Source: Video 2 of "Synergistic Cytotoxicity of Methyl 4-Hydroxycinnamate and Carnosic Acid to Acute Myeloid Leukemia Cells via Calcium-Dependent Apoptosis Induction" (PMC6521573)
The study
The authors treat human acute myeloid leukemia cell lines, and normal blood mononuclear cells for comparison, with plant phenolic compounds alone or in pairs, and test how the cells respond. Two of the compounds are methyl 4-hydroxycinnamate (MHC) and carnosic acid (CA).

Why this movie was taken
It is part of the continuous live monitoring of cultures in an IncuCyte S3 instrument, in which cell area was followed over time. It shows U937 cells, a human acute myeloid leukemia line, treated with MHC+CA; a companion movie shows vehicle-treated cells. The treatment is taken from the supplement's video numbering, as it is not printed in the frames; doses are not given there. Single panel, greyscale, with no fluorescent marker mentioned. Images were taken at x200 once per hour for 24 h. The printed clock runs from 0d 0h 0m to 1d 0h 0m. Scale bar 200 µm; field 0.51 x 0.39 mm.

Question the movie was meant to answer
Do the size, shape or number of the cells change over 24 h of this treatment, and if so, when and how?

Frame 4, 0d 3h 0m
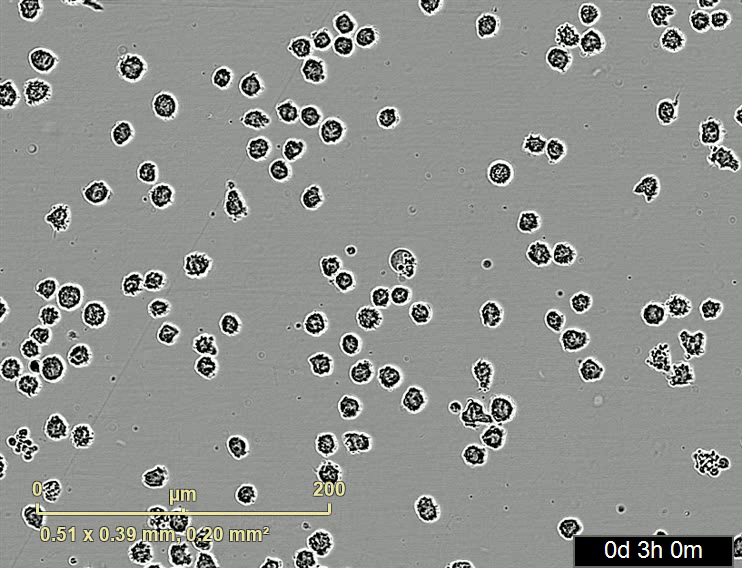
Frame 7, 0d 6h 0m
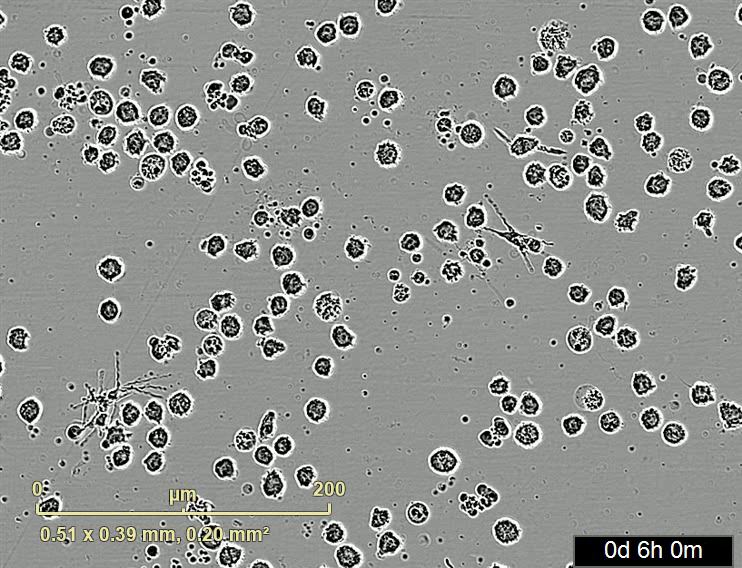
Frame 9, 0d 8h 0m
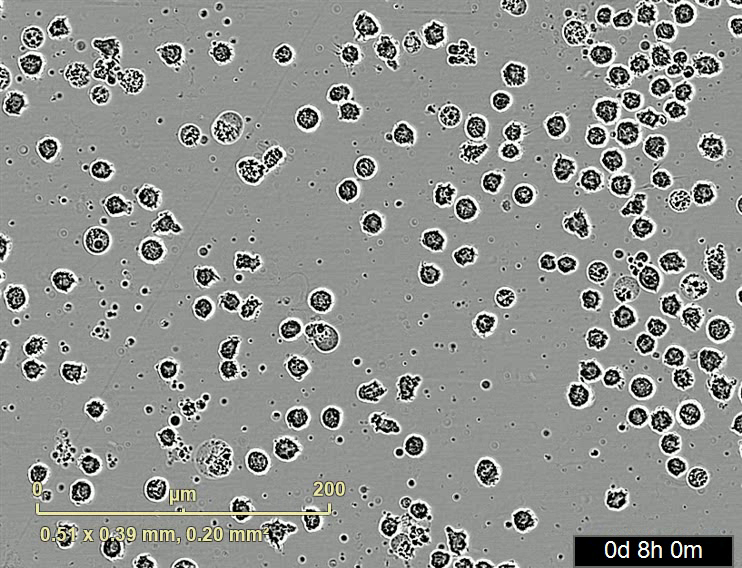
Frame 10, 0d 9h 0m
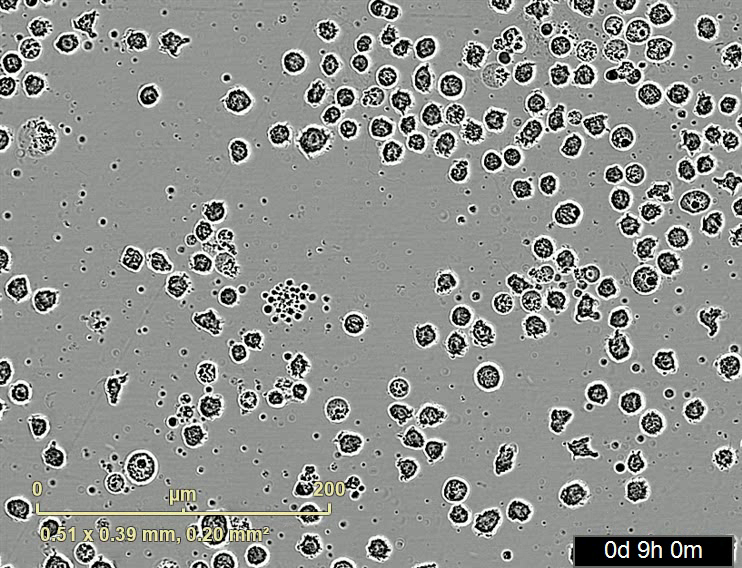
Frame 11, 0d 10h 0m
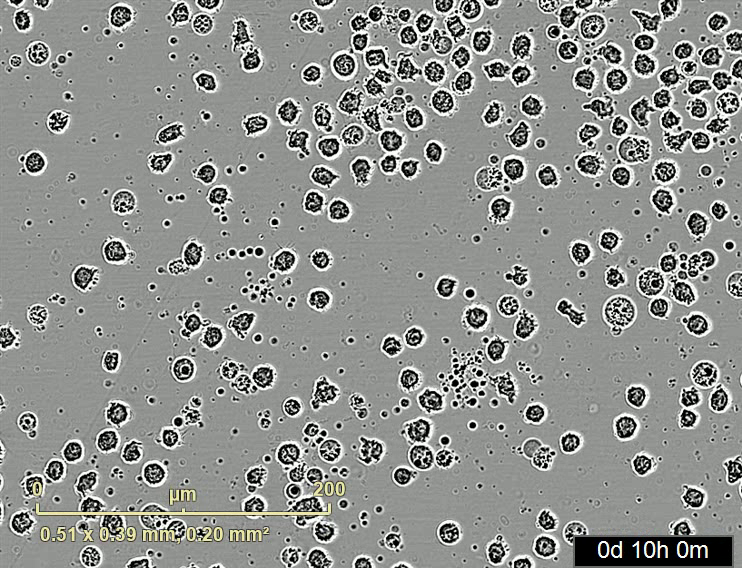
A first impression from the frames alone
Short-lived radiating, partly beaded processes at the onset of death: apoptopodia, or needles of precipitated compound?. Seen: long thin branched arrays, prominent in one hourly frame, while vesicle clusters are multiplying. Some strands are beaded, others strikingly straight and crossing. A smaller, partly beaded network returns at 11 h. Known: dying monocytic cells can extend beaded apoptopodia that shed vesicles. Inference: if these are apoptopodia, U937 blasts use this route under MHC+CA, and it could supply the scattered small fragments. The notes did not consider that straight radiating strands could also be needle crystals of a poorly soluble phenolic, with cells and debris stuck to them. Retraction fibres are a third possibility. The readings differ greatly: active cell disassembly against a dosing artefact.

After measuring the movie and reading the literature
Dying leukemia cells put out long thin threads
At 5 of the 10 hours enlarged in the treated movie, long thin threads surround a few leukemia cells that are breaking up; one untreated breaking-up cell has similar faint threads, so the faint kind at least is probably made by dying cells rather than by drug crystals.

What cannot be tested comes first. The files hold no membrane, annexin V or caspase signal, no cell-free medium with the compounds and one frame per hour. The origin, growth, shedding and lifetime of the strands are therefore untested.

What is seen: as U937 cells under MHC+CA start to break into vesicle clusters, a few are surrounded by long thin strands. They are fine and wavy at 5 h, dark and radiating or crossed at 6 h (two arrays) and faint at 7 h. The first reader's sighting is right, but the window is wider: threads were clear at 5 of 10 hours enlarged, from 4 to 11 h, the last being a net around one rounded cell.

Thirteen hand-picked 6 h segments are 11-33 µm long and mostly straight. Twelve of 13 are darker than the 5th percentile of random paths, and 8 of 13 than the 1st. Two measurements went against a confident reading. Dip spacing along the strands, median 4.1 µm, is not clearly different from ordinary cell texture at 3.1-3.4 µm, so beading rests on the eye. And the dark straight form was in 0 of 6 vehicle frames seen at full size, so it is not excluded that it needs the compounds.

Evidence for cells over crystals: 1 vehicle cell, in fragments at 9 h, carries the same faint wavy threads. That applies to the wavy form only. For the dark arrays, bends, attached vesicles and lack of later build-up favour cell processes; the low doses used in other lines, 5 and 10 µM, agree by inference.

The nearest known result is beaded apoptopodia in dying THP-1 cells and primary monocytes, with long stable-microtubule filaments in dying THP-1 macrophages. I put beaded apoptopodia at about 0.6 for the 6 h arrays, retraction fibres or a 'footprint of death' at about 0.25 and crystals at about 0.10. For the 11 h net, retraction is at least as likely.

'Short-lived' is not shown: cell positions are almost uncorrelated between frames at 5-7 h, so arrays may simply drift off.

The paper reports caspase-dependent death and a rise of low-area objects, and no passage I retrieved mentions strands; the image of Figure S2F could not be opened. I found no report in U937. At most this extends a known process to one more monocytic line. That one cell may be counted as several low-area objects is an inference.

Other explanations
1. Needle crystals of MHC or CA with debris: about 0.10 for the 6 h arrays, near 0.02 for wavy threads. For: straightness to 0.997 in 13 segments; dark form in 0 of 6 vehicle frames; pointed ends beside one 6 h cell. Against: bends and attached vesicles; no build-up in later frames; doses in the HL60 and KG-1a figures are 5 µM MHC and 10 µM CA, where precipitation is unlikely (inference; U937 video dose not stated in what I read). Elongated cells with drawn-out ends at 19 and 21 h offer another reading of the pointed cell. 
2. Retraction fibres or substrate-bound 'footprint of death': about 0.25 for the 6 h arrays; for the 11 h net and the wavy threads at least as likely as apoptopodia. For: flat net around one rounded cell. Against: loose, drifting cells; net absent at the same spot at 12 h. 
3. Fungal contamination: about 0.01; no growth or persistence in later frames. 
4. Compression, scratch or sharpening artefact as the cause of the dark strands: unlikely, about 0.02; no 8-pixel locking, fixed scratch recognised and left out. Sharpening may well exaggerate the beaded look.

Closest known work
Nearest: PMC4490561 (opened), beaded apoptopodia in apoptotic THP-1 cells and primary CD14+ monocytes. Same: several long thin strands and small round bodies from dying monocytic cells. Differs: cell line, stimulus, annexin V and fast DIC; there beading and shedding are shown, here they are not. Left as new: a probable sighting in U937 under MHC+CA, and one vehicle cell with faint threads. 
PMC7210108 (opened): same structure in infected THP-1 and primary monocytes. 
PMC12817897 (opened): label-free filaments tens of µm long with stable microtubules in dying THP-1 macrophages. 
PMC12528690 (opened): footprint of death, thin substrate-bound membranes from adherent apoptotic cells; nearest to the 11 h net. 
PMC12841904 (opened): large vesicles from apoptotic U937 and THP-1; passages returned do not mention beaded strands. 
PMC8615284 (opened): related compounds in the same lines; no passage on precipitation or protrusions returned. 
PMC5077981 (not opened): CUR+CA in AML. 
No report of beaded apoptopodia in U937 came up; titles and abstracts only.

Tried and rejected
Two automatic strand detectors mostly marked halo rings, and the second missed the 6 h array; by their counts vehicle was as high as or higher than treated, but they fail the positive case, so they say nothing either way. My first darkness comparison mixed raw and smoothed values; redone on one measure it is weaker (8 of 13 beyond the 1st percentile, not 12). Bead regularity: not distinguishable from cell texture. Tracking between frames failed. The scale-bar ripple test is uninformative because the bar is an overlay. Further full-size vehicle frames (9, 11, 12) could not be shown, so no rate per dying cell. Fungal growth rejected.

